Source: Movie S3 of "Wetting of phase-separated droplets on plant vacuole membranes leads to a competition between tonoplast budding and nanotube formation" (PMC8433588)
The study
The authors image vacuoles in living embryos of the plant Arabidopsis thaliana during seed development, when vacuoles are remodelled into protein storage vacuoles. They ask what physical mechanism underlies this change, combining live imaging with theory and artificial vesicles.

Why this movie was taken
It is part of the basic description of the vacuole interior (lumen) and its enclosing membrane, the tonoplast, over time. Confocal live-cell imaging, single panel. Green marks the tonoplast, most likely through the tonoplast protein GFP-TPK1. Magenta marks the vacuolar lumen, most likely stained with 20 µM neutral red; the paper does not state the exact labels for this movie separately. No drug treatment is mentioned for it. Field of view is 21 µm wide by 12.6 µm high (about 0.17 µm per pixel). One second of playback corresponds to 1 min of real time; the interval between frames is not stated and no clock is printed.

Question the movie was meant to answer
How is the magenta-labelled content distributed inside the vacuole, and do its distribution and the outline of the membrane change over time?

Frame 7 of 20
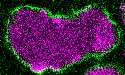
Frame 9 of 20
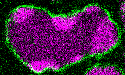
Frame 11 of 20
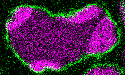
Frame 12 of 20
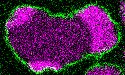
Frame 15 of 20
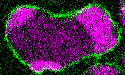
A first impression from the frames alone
A condensate leaves an inward-bent bay and migrates along the tonoplast into a lobe. Frames: the cap on the bay stretches along the flank at frame 10, lines the upper-right slope at frame 11, and has merged with the right-lobe body at frame 12, leaving the bay bare to frame 20. By the end the condensates occupy outward lobes or the two pockets flanking the lower-left cusp, and the broad bay has none. Knowledge: a partially wetting drop lowers its interfacial energy by moving to corners and concave confinement. Inference: tonoplast geometry may sort condensates, with nucleation or arrival possible anywhere but retention only in pockets. The lower-margin patch also seems to go toward the right lobe, so that lobe may act as a sink. This would let existing shape choose where a protein storage vacuole later forms.

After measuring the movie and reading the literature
Droplet bridges, then drains into a vacuole lobe
In one seed vacuole, the only liquid droplet on an inward-bent stretch of membrane joined a small droplet in the neighbouring lobe, slid along the wall and merged with a large droplet on that side within about half a minute, but a single event cannot show that membrane shape rather than ordinary fusion chose where it went.

The deciding tests cannot be run here: three-dimensional tracking, and a count over many bay droplets. What follows rests on one bay droplet in one vacuole.

As the vacuole lumen separates into dense and dilute liquids, dense drops spread on the tonoplast. The reader proposed that one drop left an inward bay for a lobe because of membrane shape.

The movement is real. The cap is on the bay in frames 8-9, forms a band along the flank in frame 10, lies on the upper-right slope in frame 11 and joins the right-hand body in frame 12; the bay then stays bare. Drift is at most 1.3 pixels and the outline nearly static.

One step was missed. A faint separate patch already sat in the upper-right lobe in frames 8-9. The cap joined it before its rear edge left the bay. This is bridging coalescence followed by drainage, not solitary migration. Interface length ends at 7.4 µm from 19-21 µm, as plain fusion predicts, although it rises slightly between frames 9 and 10.

Did shape choose the direction? Using the outline from before droplets, wetted margin shows no lobe preference in frames 8-10 and a preference from frame 12 (rotation p 0.003-0.023). The result survives independent placement of droplets and, more weakly (p 0.02-0.04), removal of the event. But frames are not independent, only three drops remain, and the lower-left one, over a cusp, is neutral. S7's two drops give p 0.14-0.23 on valid masks. The largest drop lay on the same side, and drops may connect out of plane: the right-hand body is dimmer before merging. In S7 a drop seen in the lumen fuses with a smaller wall drop and sits at the wall one frame later; in S4 a drop repositions in a nearly round vacuole, so lobes are not required. Geometry is possible, not shown.

Fig. 1G prints the event, and the text names formation, flow, fusion and repositioning. Neither figure, the text nor the supplement discusses existing shape sorting droplets. The nearest known result, directed fusion towards a condensate anchored in a membrane microcavity, is cell-free, as is fusion-driven sideward motion towards grooves; theory covers migration on membranes of varying radius. What is left is one example in a living vacuole.

A decisive test is fast three-dimensional imaging of many lobed vacuoles: if volume-matched drops merge equally often towards bays and lobes, geometry fails.

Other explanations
1. Existing geometry sorts droplets (about 35% as a real contributor; compatible with the leading explanation). For: with the outline from frames 1-5, before droplets, wetted margin shows no lobe bias in frames 8-10 (rotation p 0.28-0.76), is borderline in frame 11 (0.053-0.080), and is biased in frames 12, 16 and 20 (0.003-0.023), over the radii, thresholds and depths tried. Placing the droplets independently gives p 0.37-0.64 (f8-10), 0.043 (f11), 0.002-0.005 (f12, 16, 20). The test responds to planted cases (lobe 0.01, bay 0.993). With the bay-to-right-body arc removed, the rest still gives 0.02-0.04 late against 0.21 in frame 9. Against: one vacuole, three final drops, repeated frames are not independent; the biggest shift comes from this one event; one of the three drops is neutral; S7, with two drops in a single-vacuole mask, is not significant (p 0.14-0.23). S4 shows a drop repositioning in a nearly round vacuole.
2. Out-of-plane connection or motion (about 30% that it matters, 10% that it explains all). For: single plane; the right-hand body is dimmer before merging (163-169 against 175-190) and 177-185 after. Against: continuous in-plane shapes and rough area balance.
3. Flow carrying the drop (about 10%). For: the legend says 'flow'; the lower-left drop's centroid also moves +1.1 px rightward from frame 9 to 12. Against: that is small and occurs while it grows; the upper-left drop moves -1.7 px.
4. Dissolution in the bay and growth in the lobe (below 5%): opposed by the continuous band of frame 10.
5. In-plane rotation, drift or display: excluded.

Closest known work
Nearest: PMC11036382 (opened, passages; Nano Lett 2024): reconstituted condensates on microstructured membranes; capillary forces give directed fusion towards a condensate adhering in a microcavity. Same: a drop is pulled into one anchored in a pocket. Differs: cell-free, rigid supported membrane. Left as new: only the living-vacuole setting, with one event.
PMC8433588 (opened, all; source): the same event, named flow, fusion and repositioning; no geometric analysis.
PMC13082584 (opened, opening and passages; PLoS One 2026): zipper-like sideward movement towards grooves induced by fusion; cell-free; cites the source paper.
PMC13256346 (opened, passages; PRX Life 2026): theory of condensate migration on tubules of varying radius, with preferred place set by contact angle; drops outside tubules, not inside lobed vacuoles.
PMC9965763 (opened; keyword search returned no match). PMC10203268 (abstract only): condensates remodel membranes through wetting transitions.

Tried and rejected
In-plane drift, rotation or splicing: rejected. Curvature created by the droplets themselves: checked with the frames-1-5 outline; late bias remains. Independent droplet placement, removal of the event and planted controls: the bias survives, but with three final drops in one vacuole. S7 retention test: not significant on single-vacuole masks (p 0.14-0.23); the p 0.02-0.03 values came from masks merged with the neighbour and are discarded. The interfacial-energy proxy falls at the merger for either contact angle tried, so it cannot separate geometry from plain fusion. 'Lower patch goes to the right lobe': not resolvable. 'Droplets only in pockets': rejected for the lower-left drop.

